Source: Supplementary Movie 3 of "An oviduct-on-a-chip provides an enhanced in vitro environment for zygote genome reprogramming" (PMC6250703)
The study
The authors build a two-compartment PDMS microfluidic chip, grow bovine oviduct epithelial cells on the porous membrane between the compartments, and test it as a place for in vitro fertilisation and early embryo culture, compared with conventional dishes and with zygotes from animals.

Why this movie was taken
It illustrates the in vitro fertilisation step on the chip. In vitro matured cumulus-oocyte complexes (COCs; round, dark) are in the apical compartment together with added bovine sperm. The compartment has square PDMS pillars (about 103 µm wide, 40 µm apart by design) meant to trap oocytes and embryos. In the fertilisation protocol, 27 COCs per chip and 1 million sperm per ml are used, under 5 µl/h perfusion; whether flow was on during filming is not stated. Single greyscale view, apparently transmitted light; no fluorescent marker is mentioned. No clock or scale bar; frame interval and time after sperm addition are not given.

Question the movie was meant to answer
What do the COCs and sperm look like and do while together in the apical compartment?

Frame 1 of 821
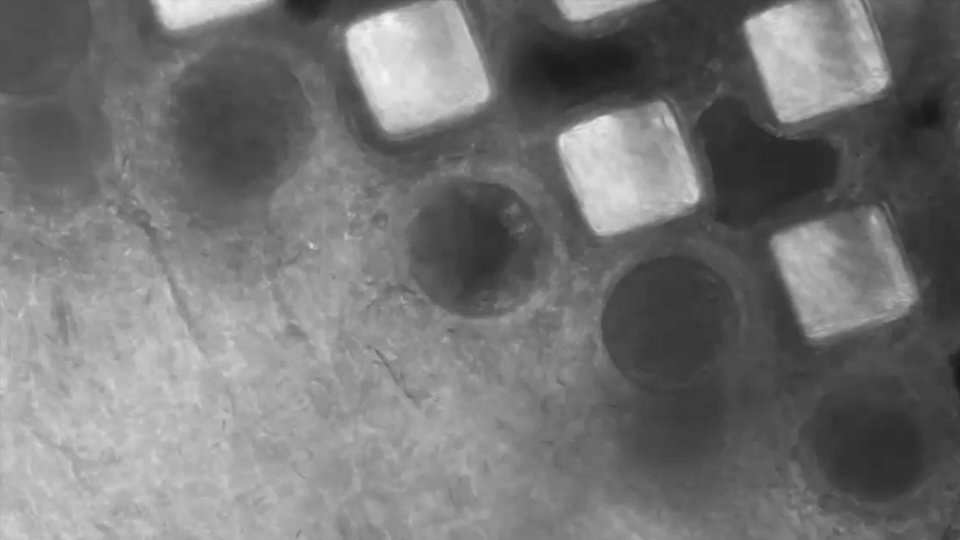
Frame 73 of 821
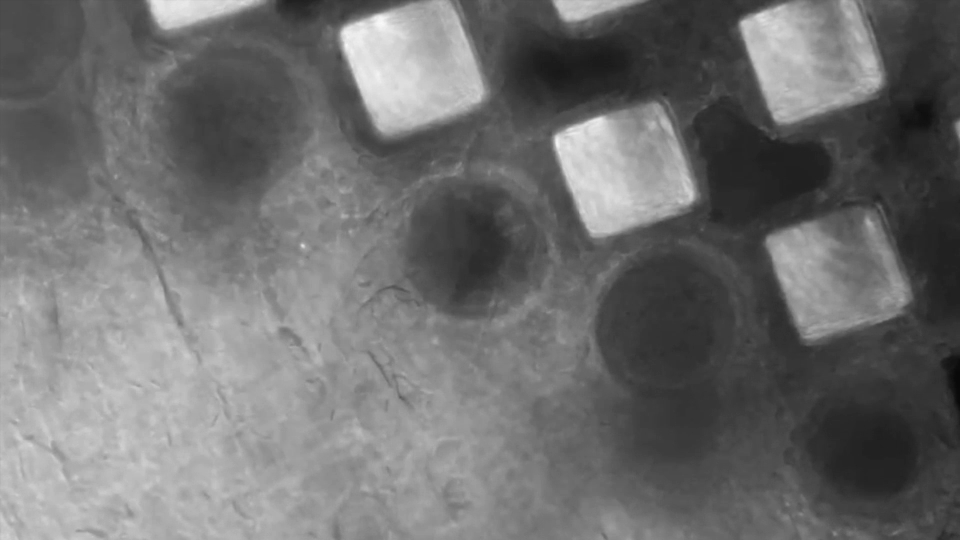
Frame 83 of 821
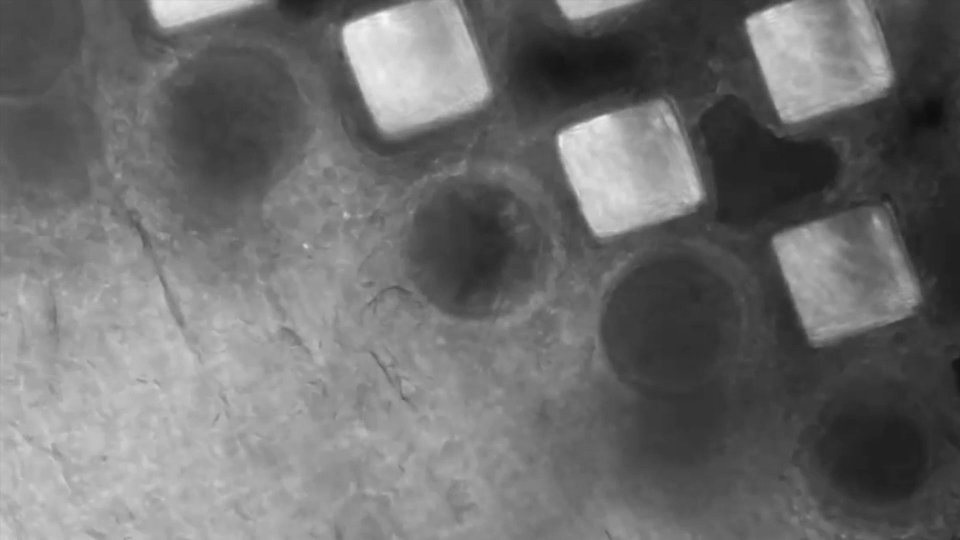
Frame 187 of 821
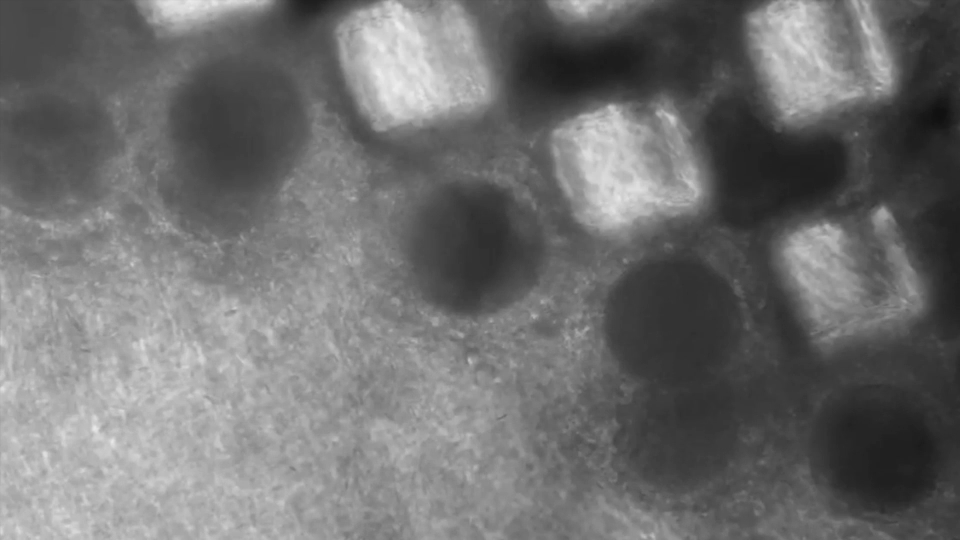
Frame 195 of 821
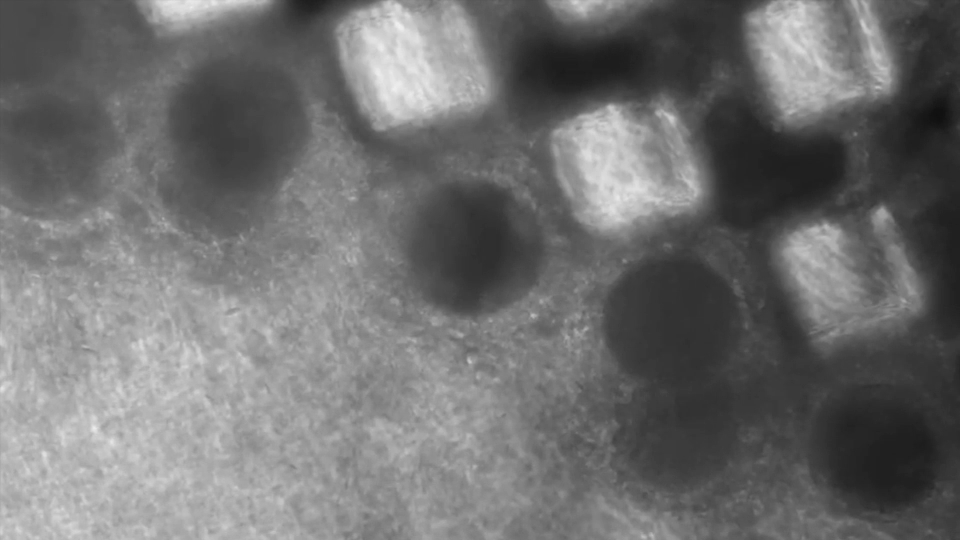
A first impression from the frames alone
An apparent single oocyte bent around a pillar corner, with a clear layer between ooplasm and PDMS. Frames: the body keeps two lobes and a notch at the pillar corner through every focal plane, with no seam between the lobes. The dark ooplasm stops short of the PDMS, and thin curved layers lie in the gap, most clearly in 282-319 and 721-821. Inference: the zona may pass the bend to the ooplasm and hold the cell there without rupture. Established: matured oocytes carry a cortical spindle and a stiff elastic zona, so a lasting bend could displace the spindle, alter the perivitelline space or change sperm access. The trap meant to hold oocytes may therefore also impose a mechanical treatment on some of them. A degenerate cell or two overlapping cells remain possible.

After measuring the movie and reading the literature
A cow egg probably squeezed between the chip's pillars
One dark body in this fertilisation chip is very probably a cow egg squeezed out of shape between pillars meant to hold it back, a failure the authors themselves report and picture.

What cannot be tested comes first. Nothing in this movie labels membrane, zona, DNA or spindle, so whether the body is one cell, alive, and inside an unbroken zona is not known.

The lobed dark body itself is real: it was segmented in 411 of 411 decoded frames, with solidity never above 0.893, while a round oocyte measured the same way reached about 0.95. It lies between the two staggered pillar rows. It has three blunt ends rather than two, one of them short and facing the front-row opening, and its notch faces the corner of a second-row pillar. A soft round cell pressed into a three-way junction would take this form.

One oocyte is likely but not settled. The body covers about 8,300 µm², less than a free neighbour (about 11,000 µm²), and no seam appears. Against this, its summed optical density was 1.24-1.55 times the mean of three neighbours in 7 of 7 frames, and above the densest of them in 5 of 7. That lies between one cell and two. I therefore put one cell at 0.7.

The clear layer is real on two faces, 13-15 µm in 9 of 9 measured frames, including those with sharp pillars; on the third face it narrows to 6-10 µm in three of nine. Its identity is open. Epithelium lines the pillars in Movie 2 and Supplementary Fig. 2a, but a comparable band is visible on only 3 of 7 faces without a dark body, and the lining in Movie 2 looks thicker than this gap. Epithelium, zona and cumulus cannot be separated. The idea that the zona transmits and holds the bend is not shown.

A second, blurred elongated body occupies the equivalent space one pillar along. My claim covers these bodies in one movie only; the other two movies have no visible COCs.

The source paper already reports the phenomenon: 103 of 230 oocytes/embryos escaped and were lost or trapped, with arrest. Supplementary Fig. 4 marks such bodies as trapped COCs, and panel b shows the same moulded outlines with pale margins. The review file says oocytes and embryos are more malleable than the agarose test particles. The paper models fluid shear round rigid circles and, in what I read, does not address solid compression, zona shape, spindle or sperm access. The nearest other paper opened, PMC5489612, cites deliberate constriction of bovine embryos.

Verdict: observation confirmed with one correction; squeezed oocyte very probable; single cell likely; zona reading untested; already in the source paper; low interest.

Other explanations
1. Two overlapping oocytes, about 0.25. For: integrated density above the neighbours' mean in 7 of 7 frames and above the densest one in 5 of 7; right lobe darker. Against: no seam in 6 frames, area below one free oocyte, density ratio below 2.
2. Degenerate oocyte, about 0.3 and compatible with the main explanation. For: dark; paper links trapping to arrest. Against: smooth sharp outline, no leaked material seen. Not excluded.
3. Folded epithelial clump, about 0.05. For: Movie 2 and Supplementary Fig. 2a show clumps between pillars. Against: homogeneous dark interior, smooth edge, match to Supplementary Fig. 4b.
4. Gap wholly from defocus or sloping pillar, about 0.1. For: pillar edges spread with focus, and P3 narrows to 6-10 µm in the late plane. Against: P1 and P2 keep 13-15 µm where pillars are sharp.
5. Gap is zona only, about 0.25. For: zona thickness is of this order (established knowledge); 4 of 7 faces without a body lack a clear band. Against: 3 of 7 have one; every pillar in the Movie 2 view is cell-lined. The automatic Movie 2 lining of 35-40 µm is thicker than the gap here and includes clumps; about 20 µm by eye. That mismatch also means a lining as thick as in Movie 2 would not leave room for a zona unless compressed.

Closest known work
PMC6250703 (source; opened with supplement and review file): same chip, same position, same deformed bodies, same cause offered (malleable cells squeeze in), and a consequence (arrest). What is left is only a description of the pale layer and of three ends; neither is a new biological result.
PMC5489612 (opened by keyword): review citing a device in which a constrictive channel raised bovine 2-cell to 8-cell development from 23.9 to 56.7%. Same: constriction of bovine embryos on a chip. Differs: intended stimulation, no wedge between pillars.
PMC12431014 and PMC10136587 (search listing only, not opened): oocyte deformation modelling; zona viscoelasticity.
Searches 22-24, 26, 27: no closer case in titles and openings.

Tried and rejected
Threshold 0.18 on a tight crop clipped the top lobe and failed on frame 1; replaced. Integrated density as a one-versus-two test: 1.24-1.55, undecided. Automatic epithelial thickness in Movie 2 merged clumps. Layer control on faces without a body: mixed, so my earlier statement that similar layers line such faces is narrowed to 3 of 7. Circle fits for oocyte A and in frame 765 unreliable. Front-row openings of 61-65 µm exceed the 40 µm design, but threshold and rounded corners affect this; if true, the squeeze is milder than the design suggests. Second-body masks merge with dark background in 3 of 7 frames, and its P0 side shows no sharp edge.

